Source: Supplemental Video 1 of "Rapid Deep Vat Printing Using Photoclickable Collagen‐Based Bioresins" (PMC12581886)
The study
The authors make light-curable resins from norbornene-modified collagen and thiolated crosslinkers, and use them to print cell-laden tissues by tomographic or filamented light (FLight) printing. One test tissue is a muscle-connective tissue interface model: mouse C2C12 myoblasts in one layer and mouse NIH 3T3 fibroblasts in the adjoining layer, each seeded at 1 million cells per mL.

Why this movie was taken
To look at living FLight-printed constructs in different zones after culture (the protocol is 3 days in growth medium, then 9 days in differentiation medium). The images are greyscale and look like transmitted light, with no fluorescent marker visible; the paper does not describe the microscope. The movie seems to show fields one after another: the opening is labelled 3T3 zone, while the last frame has no zone label and is probably the C2C12 zone (unsure). A scale bar is printed at lower right, but its value is hard to read and may differ between fields. Frame interval and playback speed are not given.

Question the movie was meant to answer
Is there any spontaneous movement in the cultured tissue, and does it differ between zones?

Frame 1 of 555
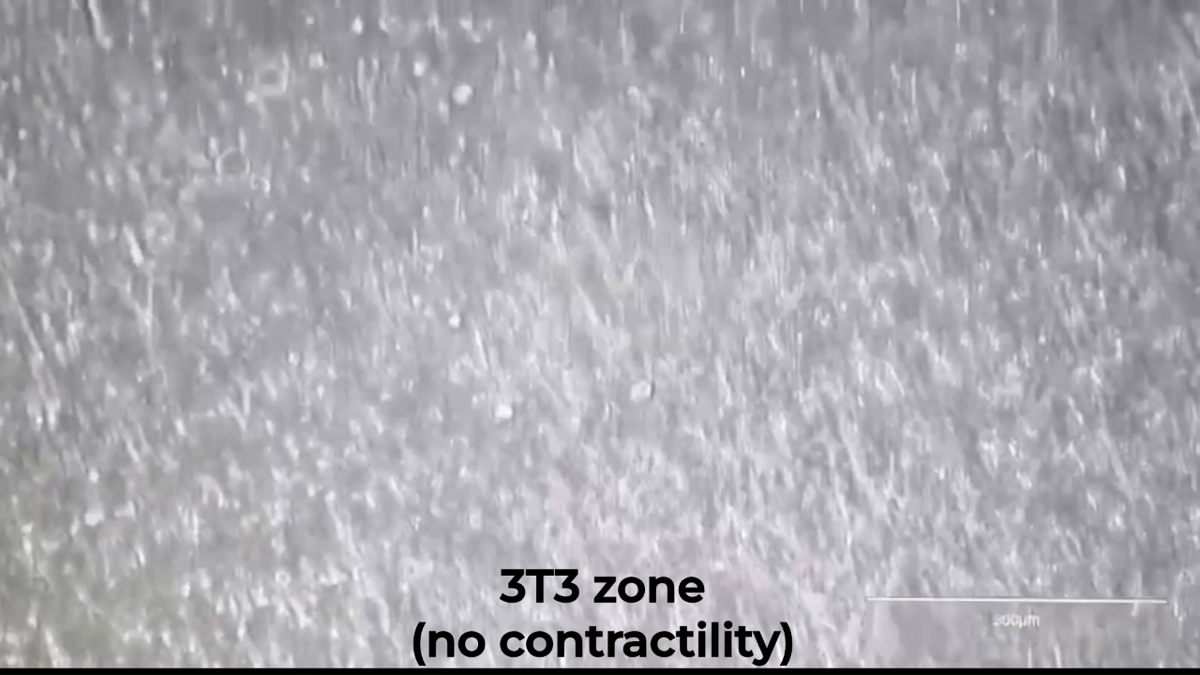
The construct joins two tissues in one collagen-based gel: 3T3 fibroblasts, standing in for connective tissue, and C2C12 myoblasts, standing in for muscle. In other work, FLight printing leaves fine parallel gel filaments with gaps between them, and cells spread and elongate along these tracks. In differentiation medium, C2C12 cells typically leave the cell cycle, fuse into multinucleate myotubes and assemble sarcomeres; mature myotubes can then twitch without a nerve when spontaneous membrane activity releases calcium from the sarcoplasmic reticulum. Fibroblasts have non-muscle actomyosin, which pulls on matrix over minutes to hours, but they lack sarcomeres and the machinery for fast twitches. The 3T3 zone is therefore an internal control: movement here would point to drift, flow or pulling transmitted from neighbouring muscle.

The fibroblast layer is now densely filled, with many short, slender profiles sharing one rough long axis, as expected if the cells have spread along the printed filaments. Without a marker, refraction alone makes the contrast, so some streaks may be gel filaments rather than cells. A few compact, bright bodies are probably rounded cells, either unspread, dividing or dying. The caption reports no contractility, but one frame cannot test that; the following frames must.

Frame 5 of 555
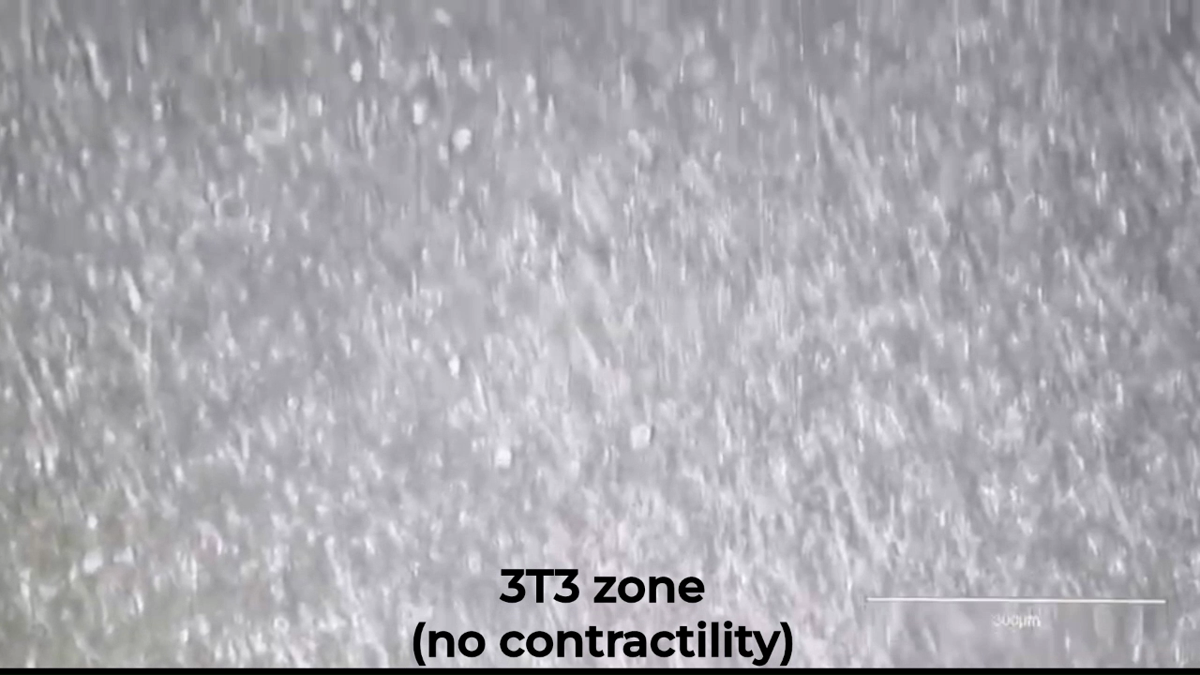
The fibroblast layer shows no contraction of its own here: the whole tissue is carried along as one block. Rounded cells far apart and the slender profiles between them all shift by about the same distance in the same direction, roughly along the shared cell axis, and their spacing stays the same. Cells shortening by actomyosin would draw neighbours together and strain the gel between them, and fibroblasts generate such pulls over minutes to hours. This shift starts abruptly and is already slowing after a few frames.

The simplest explanation is that the stage or the floating construct moved. A tug from the muscle layer beyond this field could also slide a patch of gel almost rigidly, especially along the filaments, so it is not excluded. A twitch should spring back and repeat, while repositioning should simply stop. The cells' shapes and alignment do not visibly change, which fits the control role of this zone.

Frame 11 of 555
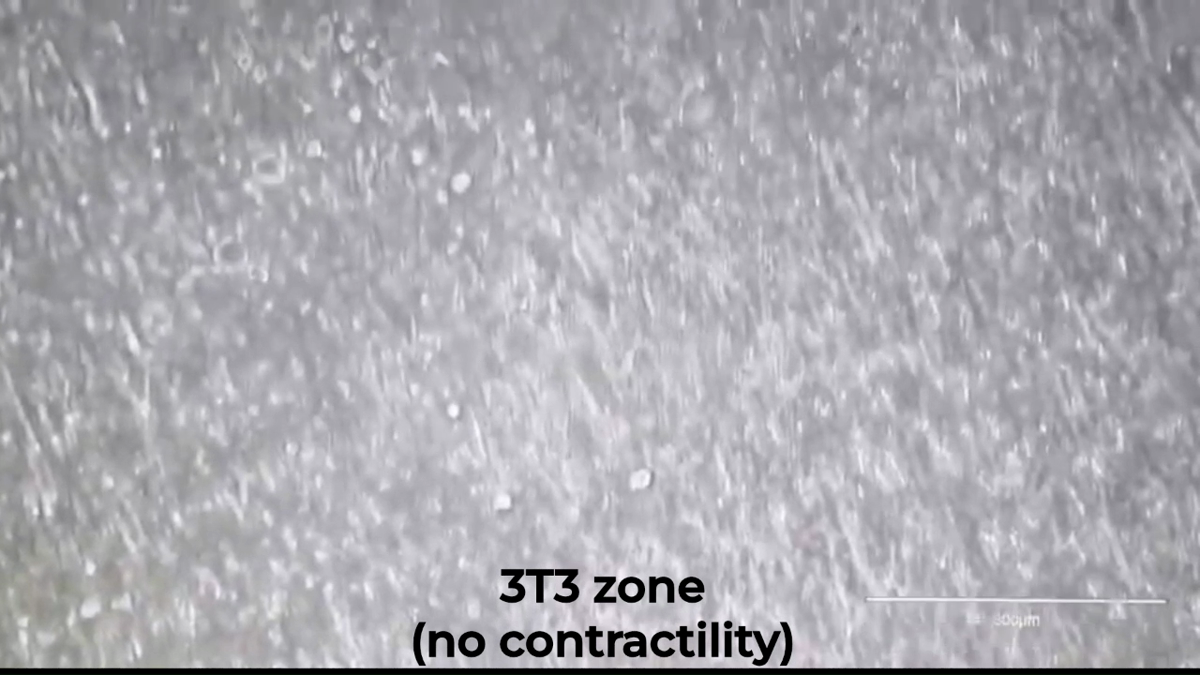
The fibroblast layer is still being carried passively, with no sign of contraction. Four rounded cells spread across the field, and the slender cells near the edge of the view, all move the same distance in the same direction while keeping their spacing. The gel between them is therefore not visibly stretched or compressed.

The slowing I noted earlier was not the end: the tissue moves, almost halts, moves again in the same direction, then nearly stops. It does not recoil at either pause. A muscle twitch transmitted through elastic collagen should be followed by relaxation toward the starting position, so this stepwise, one-way travel weakens the idea of a tug from the myoblast side and favours repositioning of the stage or construct. A slower sustained pull is not strictly excluded.

The shift also brings in a cluster of rounded bodies, probably poorly spread or dying cells, lying among the aligned fibroblasts. They entered view rather than formed here.

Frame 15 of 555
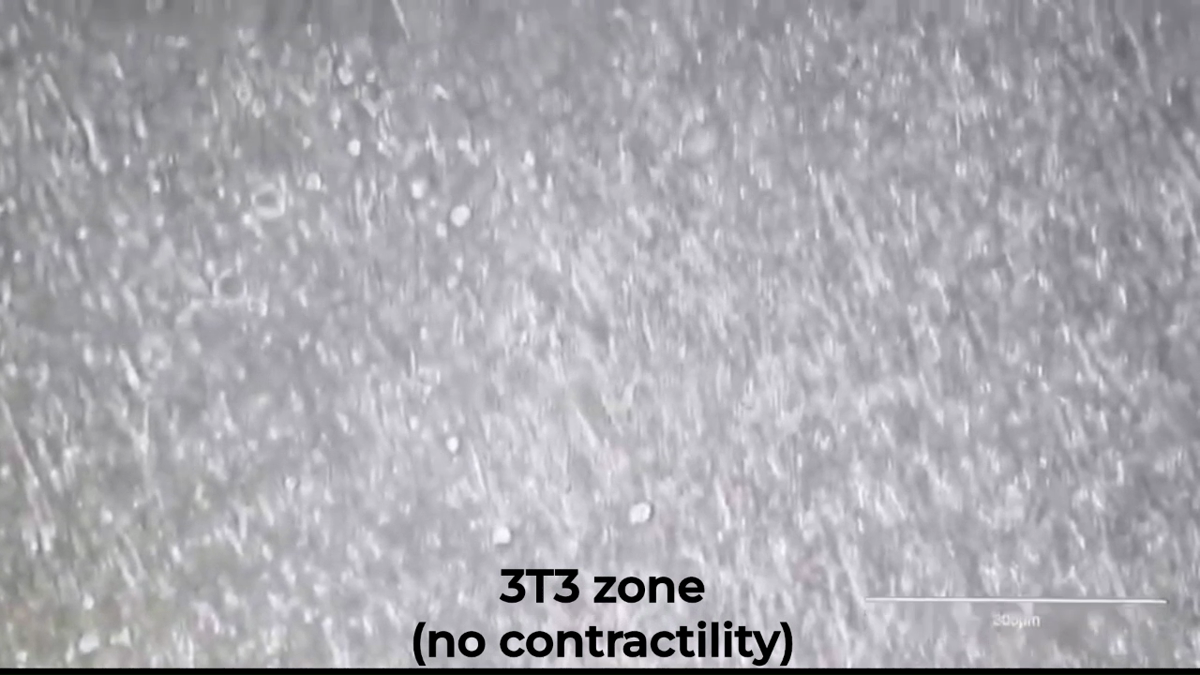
The fibroblast layer still shows no contraction, only passive transport. The rounded cells near the centre, the cluster that entered earlier and the slender cells toward both sides all travel together by about a ninth of the scale bar. Their spacing holds, so the collagen between them is not measurably strained. The travel comes in uneven steps, with smaller ones between larger ones, but none reverses, so the near-stop in my last note was only a brief pause.

The direction adds evidence. Many slender profiles lie at an angle to the path, so the tissue slides somewhat obliquely to its own grain. Tension passed from aligned myotubes would more likely run along the filaments, and elastic gel should recoil when it eased. Movement of the stage or of the whole construct is therefore the likelier cause. Slow fibroblast traction could still exist, but an interval this short and dominated by translation cannot reveal it.

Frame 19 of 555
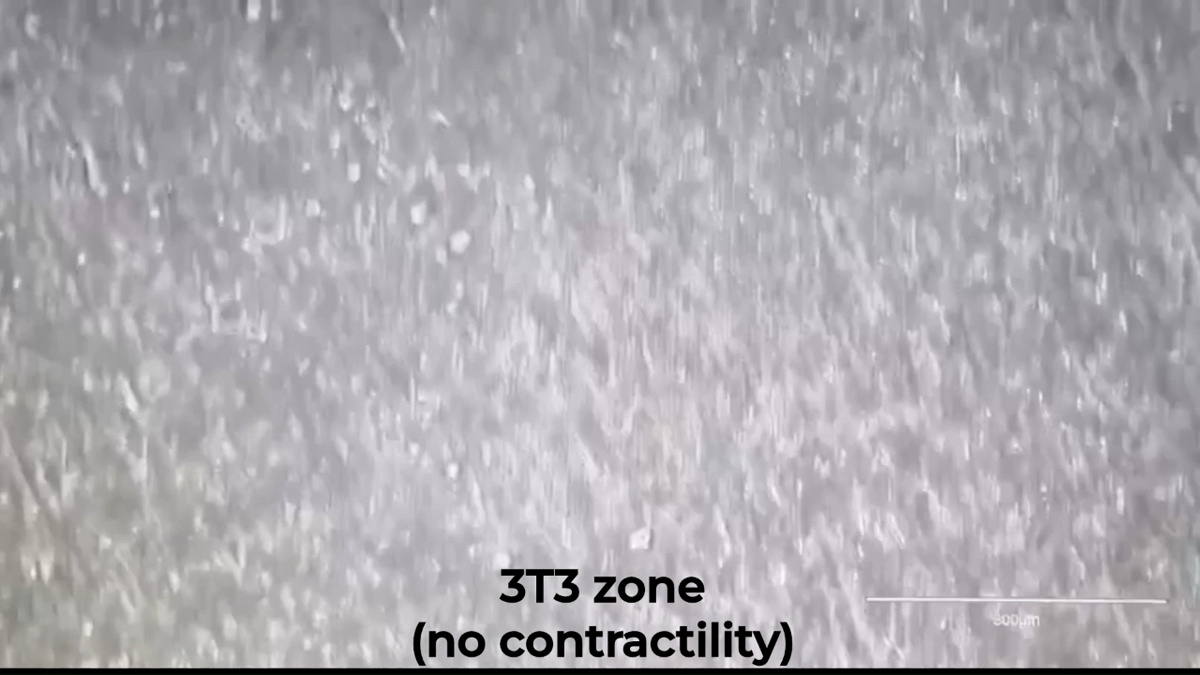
The fibroblast layer is still being transported without contracting. Rounded cells far apart in the field all move about a twelfth of the scale bar along the same path, keeping their spacing, so the gel between them shows no measurable strain. Most of this travel comes in the last two steps, after a slow start, and it continues the earlier direction without recoil. Another one-way advance adds to the case for a moving stage or construct over twitching muscle next door.

The fibroblasts have not realigned, although round and slender cells alike now look drawn out along the path. Motion blur or video compression explains this better, because it begins as the travel speeds up and affects even compact cells, whereas real elongation requires cytoskeletal and adhesion remodelling, typically over many minutes to hours. The earlier, sharper views remain the better guide to their orientation along the printed filaments.

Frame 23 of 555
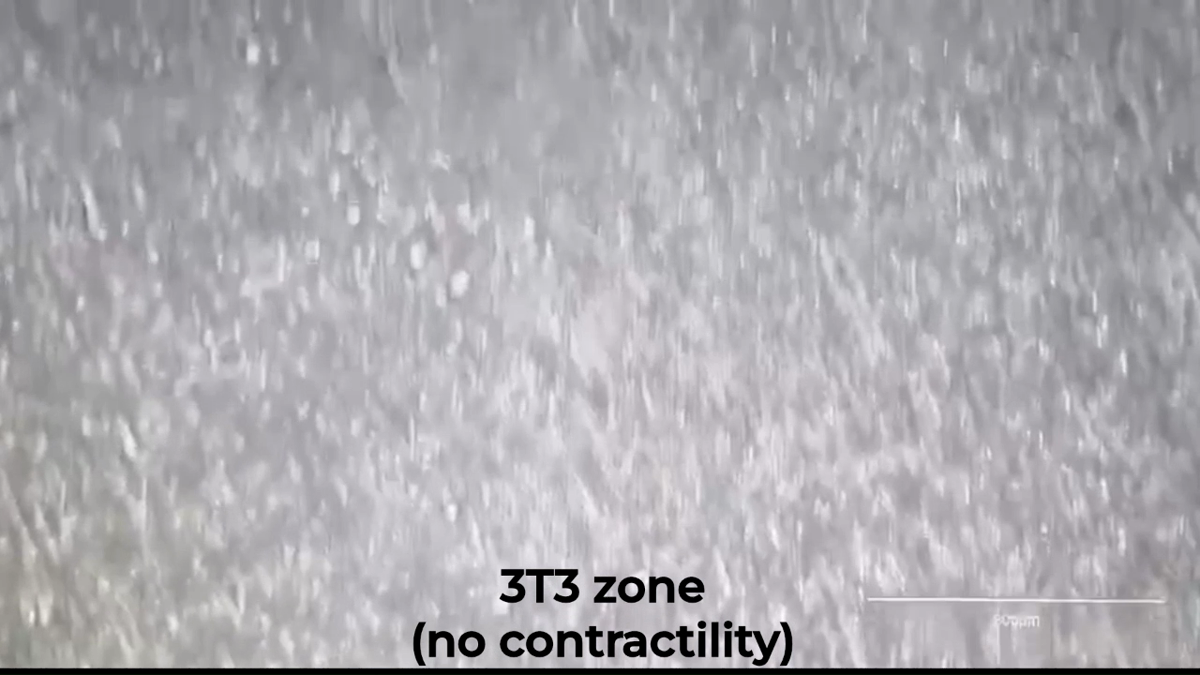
The fibroblast layer is again carried passively, and farther than over the last interval. Rounded cells near the top, middle and bottom of the view, and slender cells near one edge, all move about a seventh of the scale bar along the same path. The movement starts slowly, is fastest midway and eases at the end, without reversing.

Two points further weaken a pull from neighbouring muscle. In an anchored elastic gel, such a pull should fade with distance, but cells nearer and farther along the path shift equally, within what can be resolved. The one-way travel over the last three intervals also adds up to roughly a third of the scale bar. Engineered myotubes usually displace gel much less per twitch, and then relax. Stage or whole-construct movement remains the best explanation.

Some cells in the cluster and upper centre lose their outlines, probably from blur or compression rather than death or rounding. Slow fibroblast traction remains untested.

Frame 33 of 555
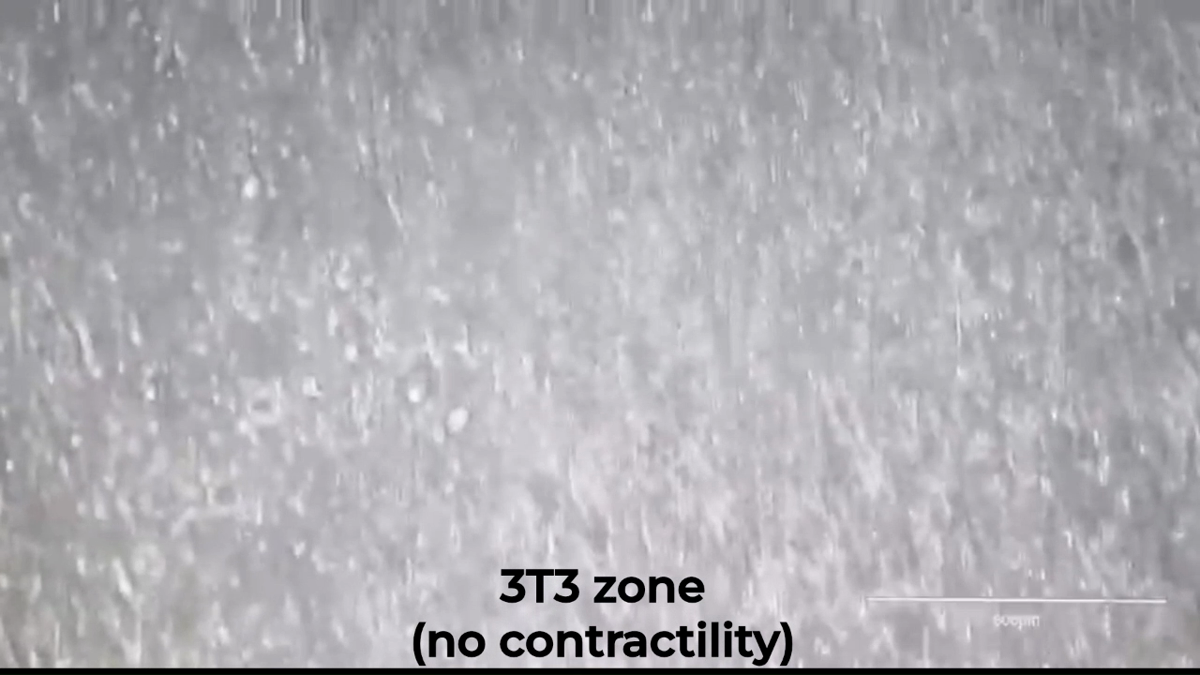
The fibroblast layer is again carried as a block, without contracting, through its largest shift so far: nearly half the scale bar. Rounded cells in the upper field and beside the central cluster, and slender cells on both sides, move equally and keep their spacing. Nearly half the travel falls in one brief surge midway, then the tissue slows almost to a stop without springing back. Fibroblast actomyosin is too slow to drive such a surge, and muscle-generated tension should strain the gel and then relax, so a moving stage or construct remains the best explanation.

As travel slows, many drawn-out cells look compact again, and rounded cells regain clear outlines. This supports my earlier reading of blur or compression: real cytoskeletal elongation would be unlikely to reverse in step with transport. Slender fibroblasts entering the view share the tissue's rough alignment, suggesting that the guided organisation extends beyond the original field. Near-rest now offers a better test for twitching.

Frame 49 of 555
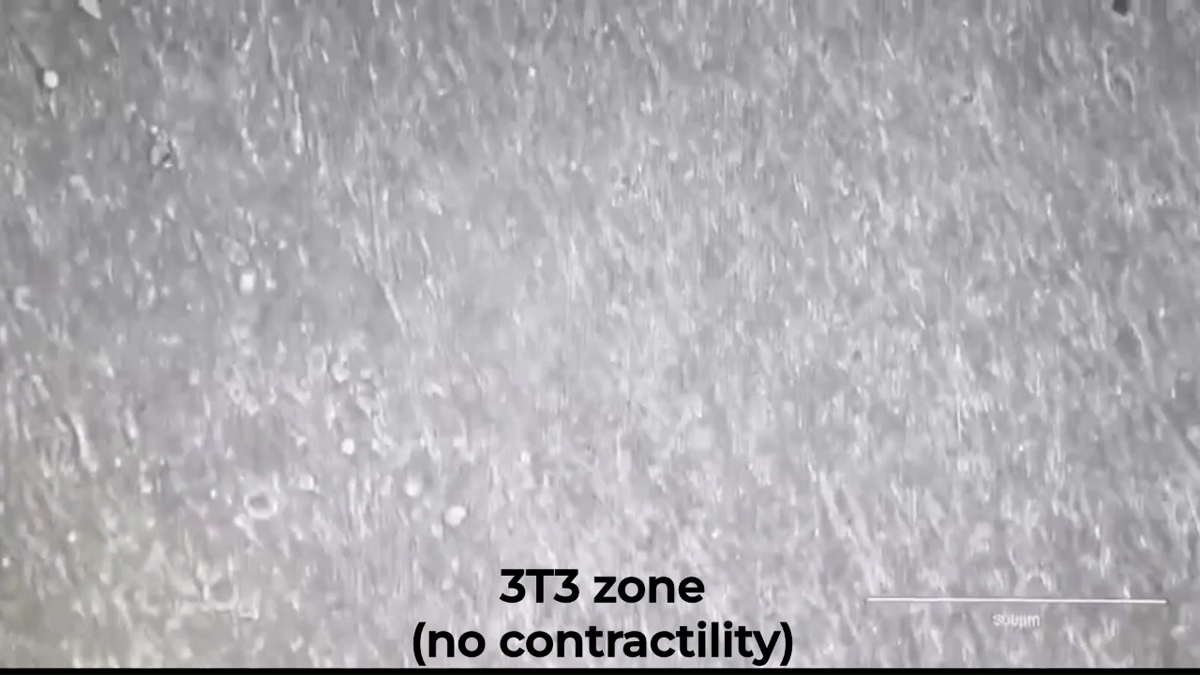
The fibroblast layer still shows no contraction of its own, and the near-rest I hoped would test for twitching proved brief. The tissue creeps at first, then travels faster in uneven steps in the same direction, covering about a third of the scale bar without recoil. Rounded cells in the upper field and central cluster, a ring-shaped body below them and a slender cell near the edge shift almost equally, so the gel between them shows no measurable strain. During the slow phase no cell visibly jerks against its neighbours, though that window is too short to exclude rare twitches.

Sharper outlines now show slender fibroblasts densely sharing one tilted axis through the centre and far side, strengthening the case for guidance by the printed filaments. The region around the cluster holds more rounded bodies and fewer clear slender profiles; its cells may have spread less well, or lie at another depth. The rounded cells do not visibly spread or burst.

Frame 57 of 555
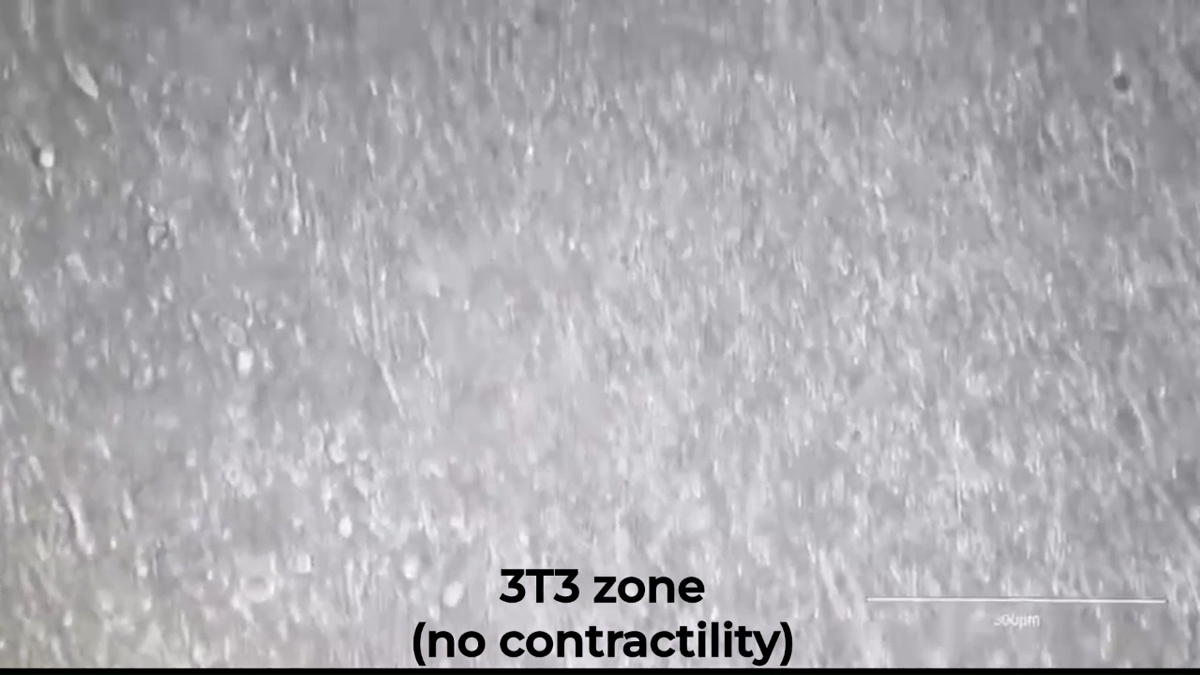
The fibroblast layer again shows no contraction of its own and is carried as one sheet. Rounded cells beside the central cluster and higher up, and a dark body near the far edge, all move about a quarter of the scale bar along the earlier path. Their spacing holds to within a few percent, so the collagen between them is not measurably strained. The tissue starts almost still, creeps, then speeds up until the end, without recoil. Stage or construct movement remains the best explanation, and the near-still moment is again too brief to rule out rare twitches.

The rounded cells turn oval along the path just as the tissue accelerates. This second match between shape and speed supports blur over cytoskeletal elongation.

A larger spindle-shaped cell enters ahead of the rounded cells, already tilted like many of its neighbours. Its tilt is visible before the fast phase and differs from the travel direction, so it probably reflects real spreading, perhaps guided by a printed filament.

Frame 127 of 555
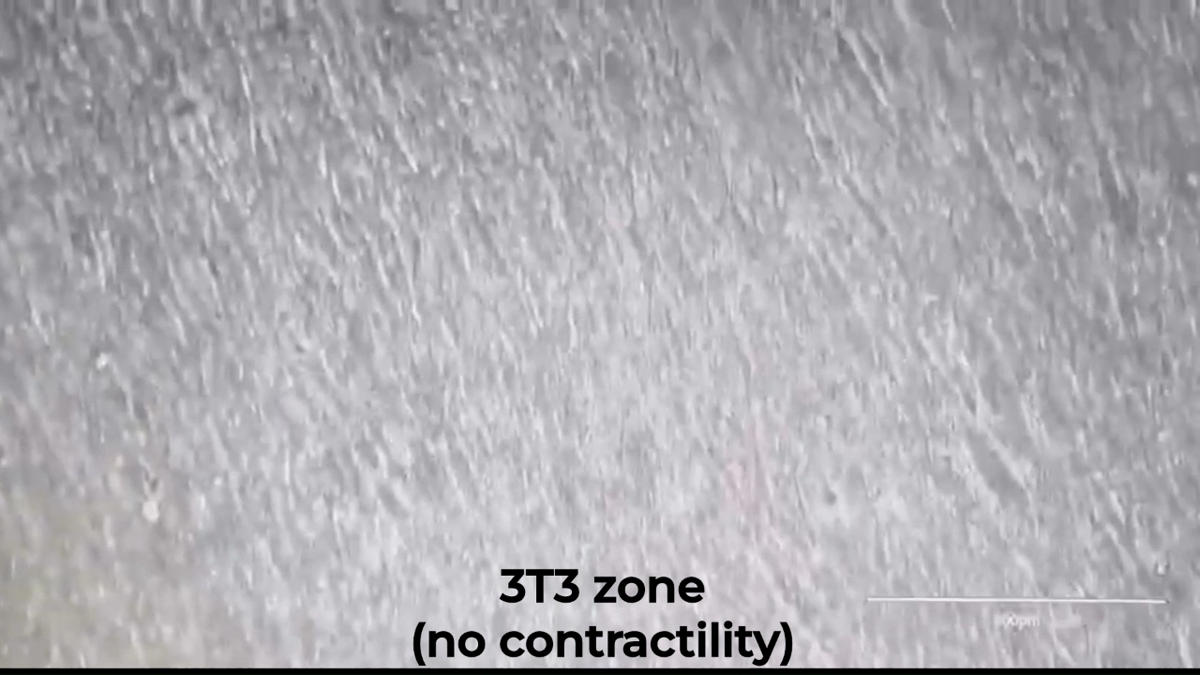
The fibroblast layer is still carried without contracting, and the distance now all but settles the cause: the tissue travels about two and a half scale bars one way, far beyond what neighbouring myotubes could plausibly pull through collagen. The spindle-shaped cell and the dark body near the opposite edge move almost equally until both leave view, their spacing steady to within a few percent. Travel is fastest midway, then slows by about half without recoil, as expected if the stage or construct is being moved to survey the layer.

The earlier cluster of rounded cells has been carried out of view, so the current field is different tissue, not the same cells elongating. Here slender fibroblasts are denser and share a tilted axis, with few rounded cells among them. Their tilt crosses the path and sharpens as travel slows, so blur cannot explain it; they have probably spread along printed filaments. The earlier patch was probably a local pocket of poor spreading, or lay at another depth.

